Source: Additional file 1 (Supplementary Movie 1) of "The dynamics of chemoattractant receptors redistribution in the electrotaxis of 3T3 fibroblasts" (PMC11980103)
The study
The authors expose cultured mouse 3T3 fibroblasts to a direct current electric field in a custom chamber and film fluorescently tagged membrane receptors and cell movement, before and during the field and after its polarity is switched.

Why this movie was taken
It is the basic live recording of the EGF receptor. The cell was transfected with a plasmid encoding EGFR-GFP and imaged by wide-field fluorescence (40x objective). Left panel: GFP signal in green. Right panel: the same signal in pseudocolour; the colour bar gives the intensity range. One image every 30 s; printed clock (hrs:min:sec) from 00:00:00 to 02:09:30. First 10 min: no field. Next 60 min: 3 V/cm, cathode on the right. Then polarity is reversed, cathode on the left, to the end. The − and + signs mark cathode and anode. Scale bar 50 µm. The file has more frames than time points, so some are probably repeated.

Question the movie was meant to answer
Does the distribution of EGFR-GFP in the cell change with the electric field and its polarity, and if so where and how fast?

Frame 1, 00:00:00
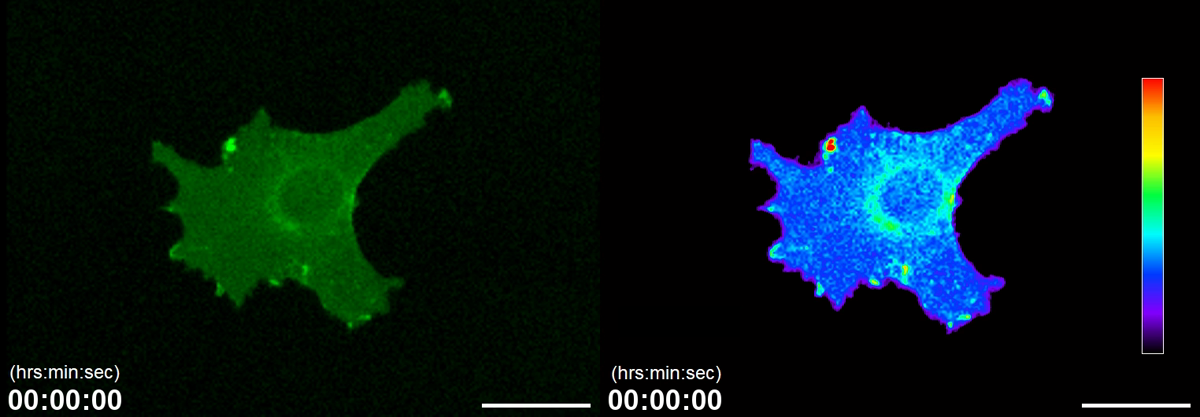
This is a single mouse 3T3 fibroblast expressing EGFR-GFP, a transmembrane receptor tyrosine kinase that binds EGF outside the cell and signals inside to Ras/ERK and PI3K, which promote actin-driven protrusion. The cell makes the receptor in the ER, exports it through the Golgi, and recycles or degrades it by endocytosis; at the surface it can diffuse laterally. A direct current field could therefore bias it by pulling its charged extracellular part, by electro-osmotic drag, or indirectly through polarised signalling and trafficking. In other cells, including corneal epithelial cells and keratinocytes, EGFR has been reported to redistribute in such fields [PMC11231101]. Reversing polarity tests whether the field sets the direction.

No field is on yet, and the receptor shows no side-to-side polarity: diffuse signal is nearly equal in the future anodal sheet, the lower lobe and the long arm, as expected for membrane receptor. It is stronger around the dimmer nucleus, probably ER/Golgi and endosomal pools plus the thicker cell centre, and along the smooth concave edge beside the nucleus, which is already about one and a half times as bright as the thin sheet. Bright patches sit at several protrusion tips and margins, the strongest on the future anode side; they may be vesicle clusters or ruffled, folded membrane. The cell's shape is asymmetric: the long arm, the lower lobe and the concave edge between them face the future cathode, while short spikes line the other side. These are the baseline for later changes.

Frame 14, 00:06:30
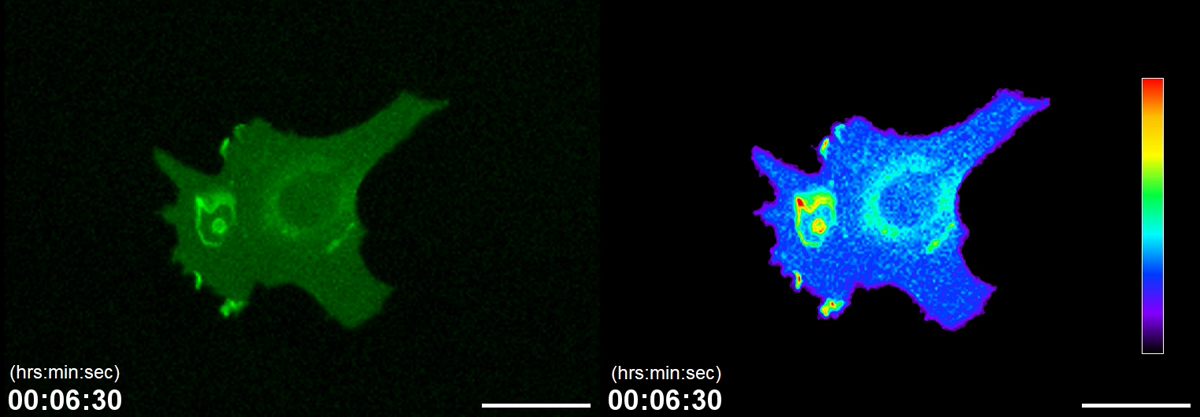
With no field yet applied, the cell is ruffling spontaneously. Between the nucleus and the future anode side, it raises what is probably a circular dorsal ruffle: a faint EGFR-GFP ring at about 4:30 becomes a sharp, irregular ring roughly 20 µm across, enclosing a bright spot. In other cells, growth factor receptor signalling through Rac drives branched actin to lift such walls, and circular dorsal ruffles can internalise EGFR [PMC11507850]. Closure is not seen here, and the inner spot could be a second fold or a forming vesicle.

The cell also tries out its future cathodal side. The lower lobe flares at 1:30–3:30, and the concave edge beside the nucleus pushes out a bump from 3:30, folds it into an intense patch by 5:00–5:30 and draws it back by 6:30. Patches at all these margins appear, shift and fade within a minute or two, favouring ruffles over stable vesicle clusters for most of them. Stacked membrane alone could brighten wide-field signal, so true receptor enrichment is unproven. The perinuclear pool stays steady, while the long arm narrows at its end and loses its bright tip. The cell can thus generate strong local EGFR asymmetry in minutes, on either side, without a field; later redistribution must outlast and exceed this.

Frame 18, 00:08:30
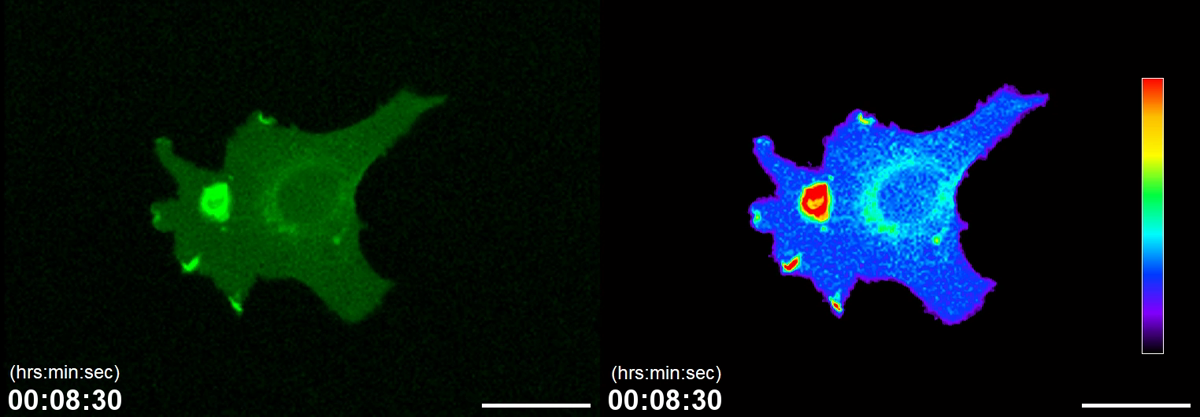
The cell is now contracting its circular dorsal ruffle, still with no field applied. The wall draws in from about 18 × 25 µm to 14 × 17 µm in two minutes, mostly because the side farther from the long arm sweeps inward. The inner spot opens into a small loop and merges with that wall, which favours a second fold over a separate vesicle. By 8:00 the walls form a tight U, and by 8:30 a compact patch with only a slightly dimmer centre.

Actin turnover, probably with myosin contraction, gathers receptor-bearing membrane into a smaller, more folded area; the brightening therefore need not mean recruited EGFR. Such ruffles can seal into macropinosomes, but no separate vesicle is visible yet.

Short-lived ruffles keep flaring at the spiky margin, on the future anode side, and one appears on the upper edge. The long arm and perinuclear pool barely change, so the strongest receptor asymmetry remains spontaneous and local.

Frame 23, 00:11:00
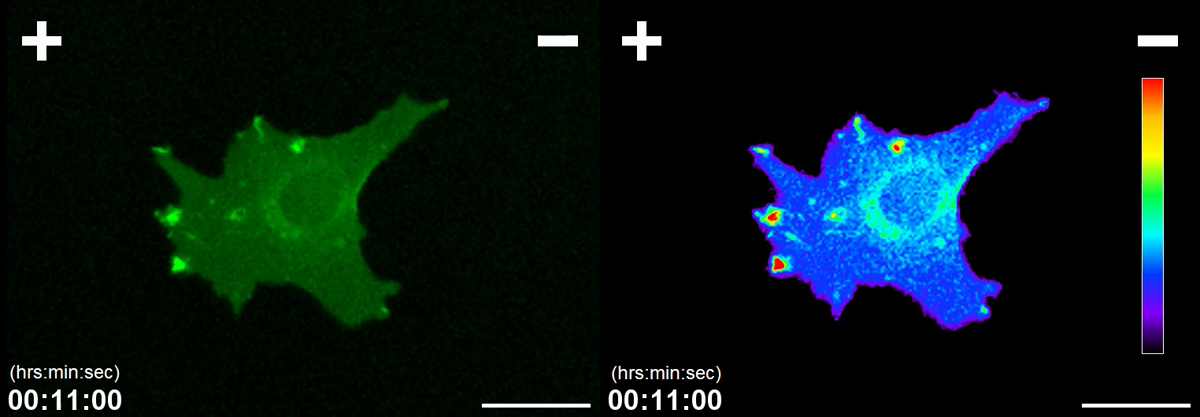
The cell finishes collapsing its dorsal ruffle, mostly before the field comes on at 10:00. The compact patch shrinks at 9:00 and 9:30, is faint and broken by 10:00, and leaves a small spot that persists to 11:00. The folded wall has probably flattened, letting EGFR spread back into the dorsal membrane; the remnant could be a macropinosome, but no sealed, hollow vesicle is resolved.

Ruffling continues in the first minute at 3 V/cm. Anode-side folds, elongated at 9:30–10:00, condense into two bright patches, while a fold at the upper edge moves inward and compacts. The lower cathode-facing lobe raises small bumps with a weak EGFR-GFP spot, and the long arm's tip brightens slightly. These may be the first field response, but are no larger than earlier spontaneous ruffles.

The perinuclear pool and broad surface signal hold steady, so EGFR shows no cell-wide shift toward the cathode. One minute is probably too short for receptor to drift or diffuse across this cell.

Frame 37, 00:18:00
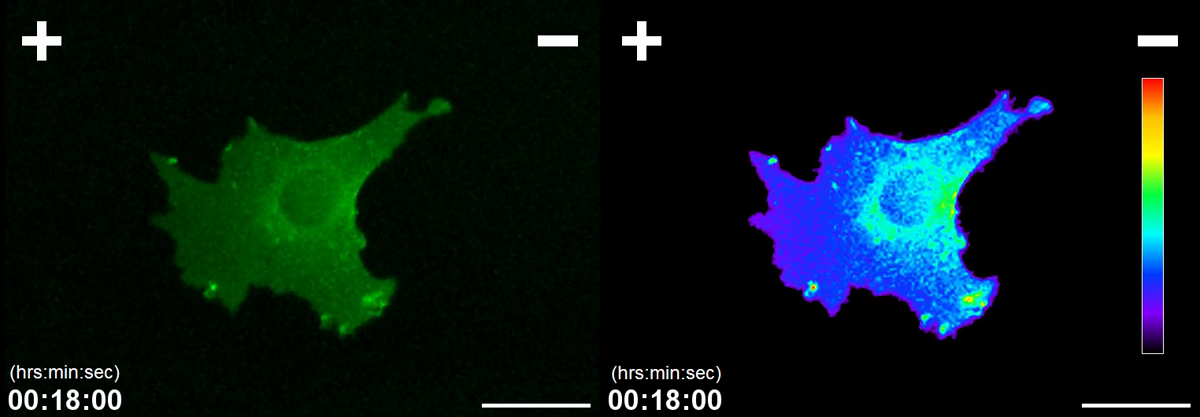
The cell is now polarising along the field: EGFR-GFP builds up toward the cathode while the anode-side membrane loses it. The gradient becomes discernible at about 12:30, and by 18:00 the anodal margin has lost about a third of its diffuse signal while the concave edge beside the nucleus and the lower lobe have each gained roughly a quarter. The cell's total signal stays within a few per cent, so receptor is being moved rather than bleached or newly made. The smooth gradient, without visible vesicle streams, suggests receptor drifting in the plasma membrane, perhaps dragged by electro-osmotic flow. Biased trafficking or a change in cell thickness could contribute. The perinuclear ring stays put, as expected for an internal pool.

Ruffling shifts over the same minutes. The cathodal half carried almost none of the bright folds in the five minutes before the field; from 13:00 to 18:00 it carries about four fifths. The concave edge raises a fold at 12:00–13:30 and the lower lobe forms bright folds by 12:00 and keeps renewing them, while the anode-side folds have mostly faded by 13:30. The lobe's bumps at 11:00 were therefore probably an early response. Both changes begin together, so this movie cannot say which leads. Suppression is incomplete: an anode-side fold flares at 17:00. The cell has barely translocated.

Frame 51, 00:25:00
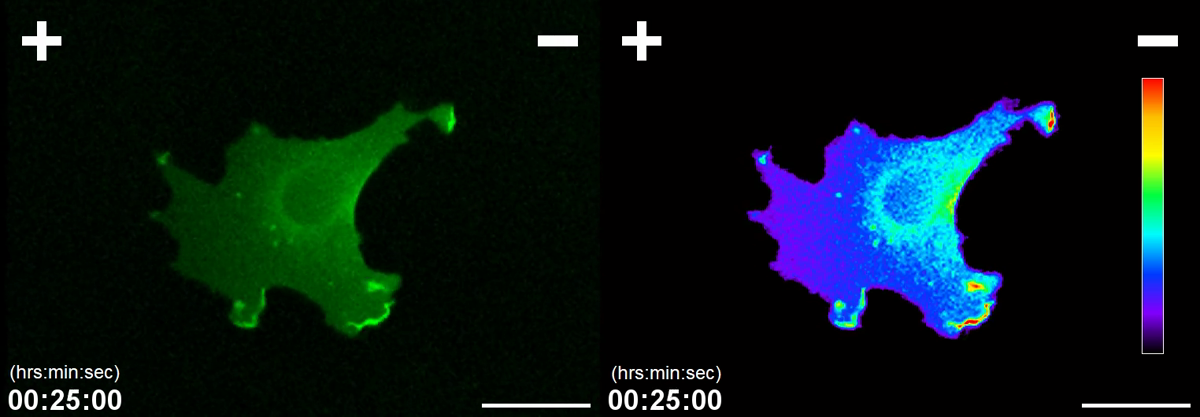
The cell is deepening its EGFR-GFP gradient 15 minutes into the field. The anodal margin keeps about half of its pre-field diffuse signal, the concave edge beside the nucleus has stopped rising, and the gain now goes to the lower lobe and the long arm, the parts that reach farthest toward the cathode. The perinuclear ring stays in place. This slow, smooth change through several rounds of ruffling still fits lateral drift of surface receptor, which would pass the concave edge and collect at the cathodal ends, though biased trafficking remains possible.

Ruffling loses part of its early cathodal bias. A fold flares along the anode edge at 20:30, reappears lower on that margin by 21:30 and fades by 24:00, while the cathode-facing lower lobe quiets near 22:30; over this interval the bright folds are divided roughly evenly between the two halves. The lower lobe then raises a bright ruffle at 24:00–25:00, and the long arm's tip widens into a small fan with a persistently bright rim. These cathodal folds outshine the anodal ones, probably because folding stacks receptor-richer membrane.

Protrusion is not strictly cathodal: a spike on the lower margin becomes a ruffling lobe, extending roughly 5 µm mostly across the field. The cell body has barely moved, so receptor redistribution precedes clear migration.

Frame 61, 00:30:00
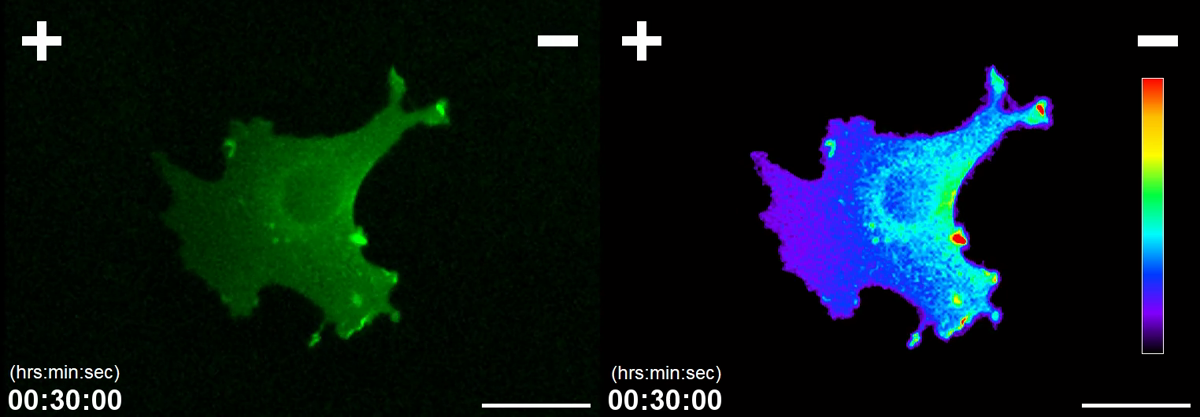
The cell now opens new protrusion sites, mostly in its receptor-richer, cathode-facing half, which carries about four fifths of the bright folding. The concave edge beside the nucleus, which had folded briefly early in the field, raises a faint bump at 27:30, which grows by 29:00 and condenses into a very bright EGFR-GFP patch by 30:00. It is probably a small ruffle folding up; a bleb is possible. Arising just below the densest diffuse signal, it fits local receptor signalling to actin, but the same edge also folded before any field was on, so it does not prove it.

Direction remains loose. The long arm grows a side branch across the field from about 28:30, and the lower lobe throws out a finger that thins and then shortens. The lower-margin lobe noted at 25:00 loses its ruffle by 27:30, while a weak fold persists on the upper anode-side edge.

The gradient still deepens, but more slowly: the anodal margin dims by another tenth and the lower lobe gains a little, while the concave edge does not rise. Puncta below the nucleus stay put, favouring surface redistribution over bulk vesicle transport.

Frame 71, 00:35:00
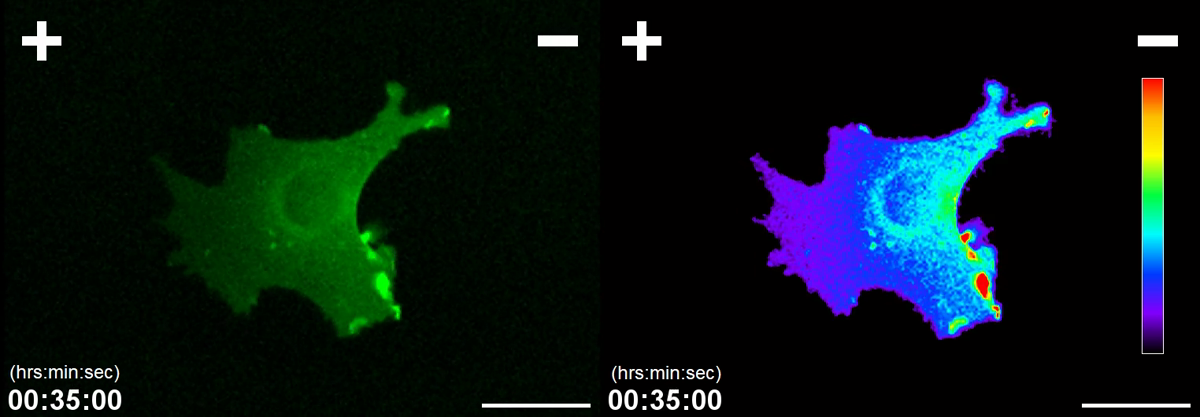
The cell is now concentrating its largest ruffling on the cathode-facing edge below the nucleus. The compact fold seen there at 30:00 shrinks by 31:30, and the neighbouring lower lobe spreads into a smooth, rounded sheet by 32:30. Within a minute the sheet appears to lift and fold into an intensely EGFR-GFP-bright ruffle about 16–18 µm long, which breaks into several patches by 35:00. This spread-then-fold cycle suggests actin pushes out membrane that adheres poorly, so the edge advances only a few micrometres. Stacked, receptor-rich membrane probably explains the brightness.

Anodal ruffling is weakened rather than abolished: an upper-edge fold expands into an irregular ring at 31:00–31:30, then collapses by 32:30. The finger on the lower margin retracts, and both arm tips keep ruffling.

The diffuse gradient is still growing slowly. The anodal margin dims by about a tenth in these five minutes and the long arm's end brightens by a similar amount, while the concave edge has levelled off. Field-driven drift therefore still outpaces back-diffusion at the cell's far ends. The anodal margin has not retracted, so the cell is protruding without yet migrating.

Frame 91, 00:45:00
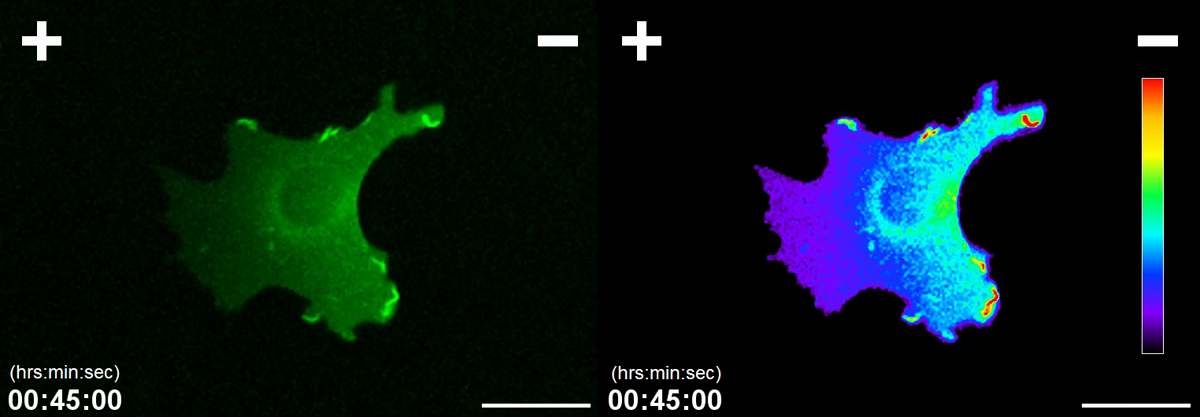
The cell keeps deepening its EGFR-GFP gradient, now slowly, while its edges go on ruffling. Over these ten minutes the anodal margin dims by a further eighth, and the lower lobe and long arm brighten by about a tenth, so that the arm's end approaches the brightness of the dense zone beside the nucleus. A slow approach of this kind fits continued drift increasingly opposed by back-diffusion. The perinuclear ring and the puncta below it stay put.

The cathode-facing lower lobe repeatedly folds and relaxes: one fold compacts by 36:30 and shrinks by 38:30, intense patches flare at 41:30 and scatter by 43:30, and a thin new rim fold forms by 45:00. The edge gains little ground, so its protrusions probably still fail to adhere.

Anodal ruffling persists too. The upper corner raises a roughly 15 µm fold at 38:30 and smaller ones later, generally dimmer than the cathodal folds, as expected where membrane is receptor-poor. About four fifths of the folded area is nonetheless cathodal.

The receptor-rich concave edge stays smooth, which weakens the link between receptor density and protrusion; tension from actin bundles may restrain it. The cell body still has not clearly migrated.

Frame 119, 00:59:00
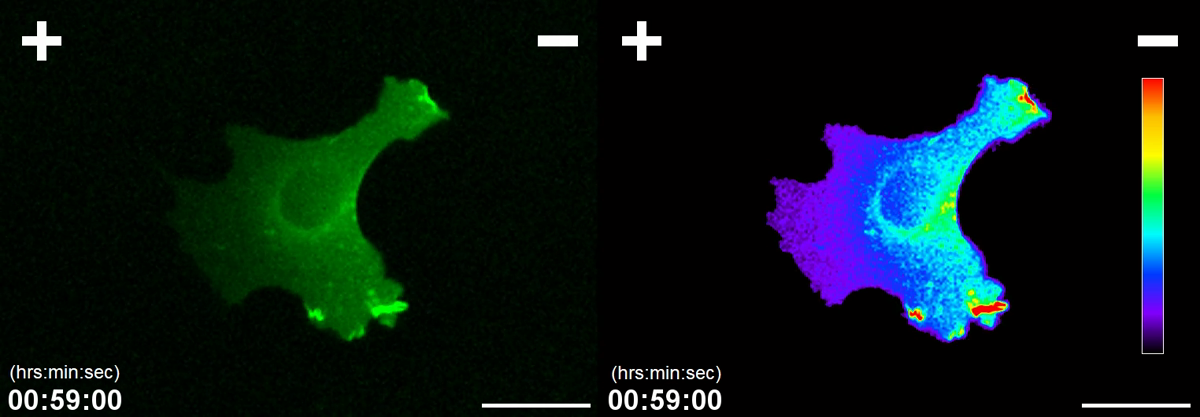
The cell is becoming more polarised in its edge activity: bright folding is now almost confined to the receptor-rich cathodal half, whose share rises from about three quarters before 52:00 to over nine tenths afterwards. The lower lobe quiets around 52:00, then raises intense folds by 56:30, leaving one about 15 µm long at 59:00. On the long arm, membrane fills the cleft between main tip and side branch, making a broad fan by 59:00. Actin probably spread a lamellipodium between the two.

The anodal side still protrudes, but the protrusions do not last. A lower-corner lobe swells at 49:30 and an upper one at 52:00; both withdraw with little bright folding. The anodal margin ends roughly 2–4 µm further in, perhaps beginning retraction.

Diffuse receptor has now levelled off at the cathodal end, where the lower lobe and long arm hold their brightness, while the anodal margin still loses a little. This is close to the balance expected between drift and back-diffusion. Brighter EGFR-GFP spots come and go along the concave edge, possibly receptor clusters or endosomes. The nucleus has not moved, so the cell is reshaping rather than clearly migrating.

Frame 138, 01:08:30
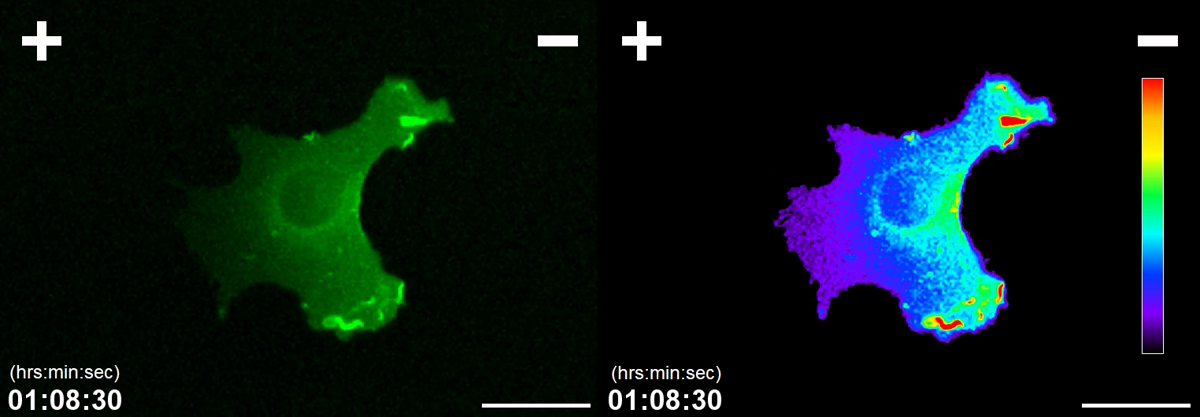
The cell is holding its EGFR-GFP gradient near steady at the end of the cathode-right exposure, and it is now withdrawing its anodal margin. Diffuse signal in the lower lobe and long arm is about five times that of the anodal margin and changes little, so drift and back-diffusion are probably close to balance; the perinuclear ring holds its place. The anodal margin slips in by roughly 4–6 µm in ten minutes, with almost no ruffling there, while the nucleus stays put. The cell's outline is therefore shifting toward the cathode even though its body is not, perhaps because anodal adhesions are letting go.

The cathodal lobes sustain nearly all the ruffling. The lower lobe's fold shrinks by 1:02:00, a new one lines the cathode-facing edge at 1:04:00, and by 1:07:00 two adjoining folds, each about 17 µm across, line most of its lower margin before breaking up. Meanwhile its notches fill to make one broad, rounded lobe, probably as neighbouring actin-driven ruffles merge. Folds also move around the long arm's fan, which pushes out a blunt knob by 1:07:00.

The lower anodal corner extends a narrow process mostly across the field; its small bulb thins into a spike. This established polarity is the reference for the coming reversal.

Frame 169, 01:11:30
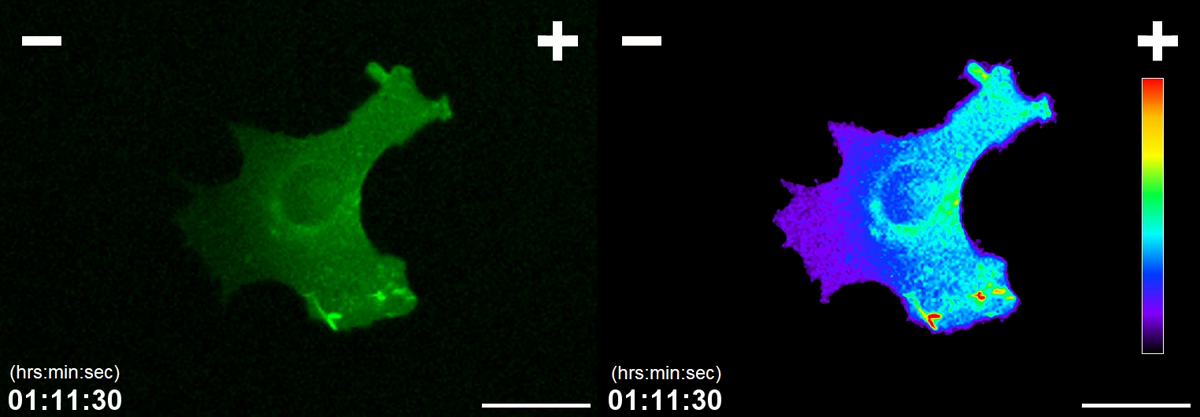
The field has just been reversed, and the cell's EGFR-GFP gradient still points toward the old cathode, now the anode, but it has already begun to relax. Within about 90 seconds the old dense zones give way: the strip along the concave edge narrows and loses some 40% of its field-induced excess, and the lower lobe and long arm each dim by about a tenth. The receptor-poor margin, which had been flat, brightens by about a fifth, a small but real gain. Loss and gain starting together fit surface receptor moving back across the membrane as soon as the force changes sign; the long distance explains why most of the gradient is still there. The perinuclear ring again stays put.

Ruffling has not changed sides. Bright folds cap the long arm's tip and line the lower lobe's outer edge just before the switch and remain intense at 1:10:30. By 1:11:30 the arm's fold is gone, leaving a blunt finger angled toward the new cathode, and the lobe keeps small patches plus a fold on its new cathode-facing side; single folds have vanished this quickly before. Almost no folding appears on the new cathodal margin, and the lobe still bulges slightly toward the anode.

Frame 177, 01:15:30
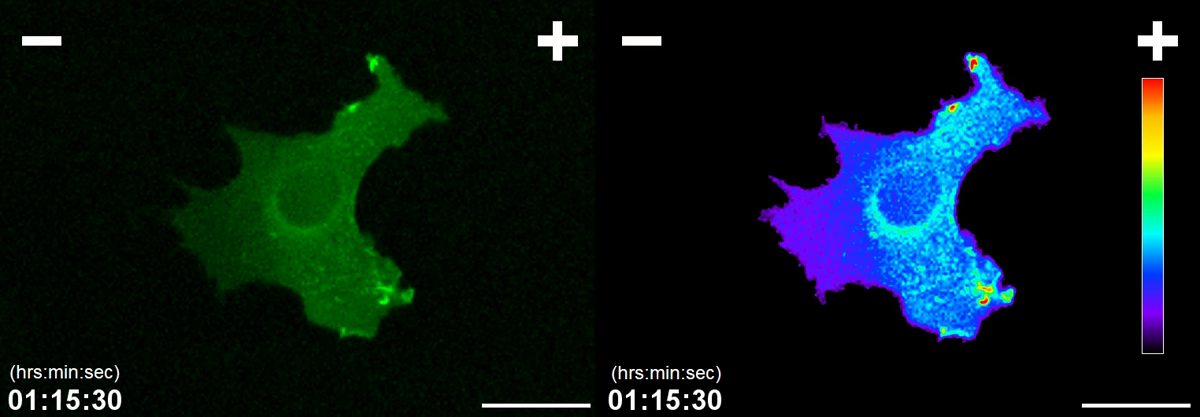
The cell is now dismantling its old EGFR-GFP gradient, about five minutes after reversal. The concave edge, now facing the anode, loses its remaining dense strip and falls back to about its pre-field level; the lower lobe and long arm dim by 15–20%. Signal across the nucleus evens out, while the receptor-poor side brightens by about 40% and its boundary with the brighter cell body softens. Loss on one side with gain on the other, at unchanged total signal, fits surface receptor drifting back with diffusion assisting; bleaching alone would not brighten the poor side. The perinuclear ring stays put and stands out more clearly as the overlying surface signal levels, supporting a separate internal pool.

Ruffling still follows the old polarity: essentially all bright folds remain in the receptor-rich half that now faces the anode. The lower lobe raises an intense fold roughly 30 µm long on its anode-facing edge by 1:13:00, which breaks into patches by 1:15:30. The only hint of change is local: the arm forms new folds on its cathode-facing edge and lengthens its finger, while its anodal tip narrows. Thin spikes lengthen slightly on the cathodal margin, but the cell has not translocated.

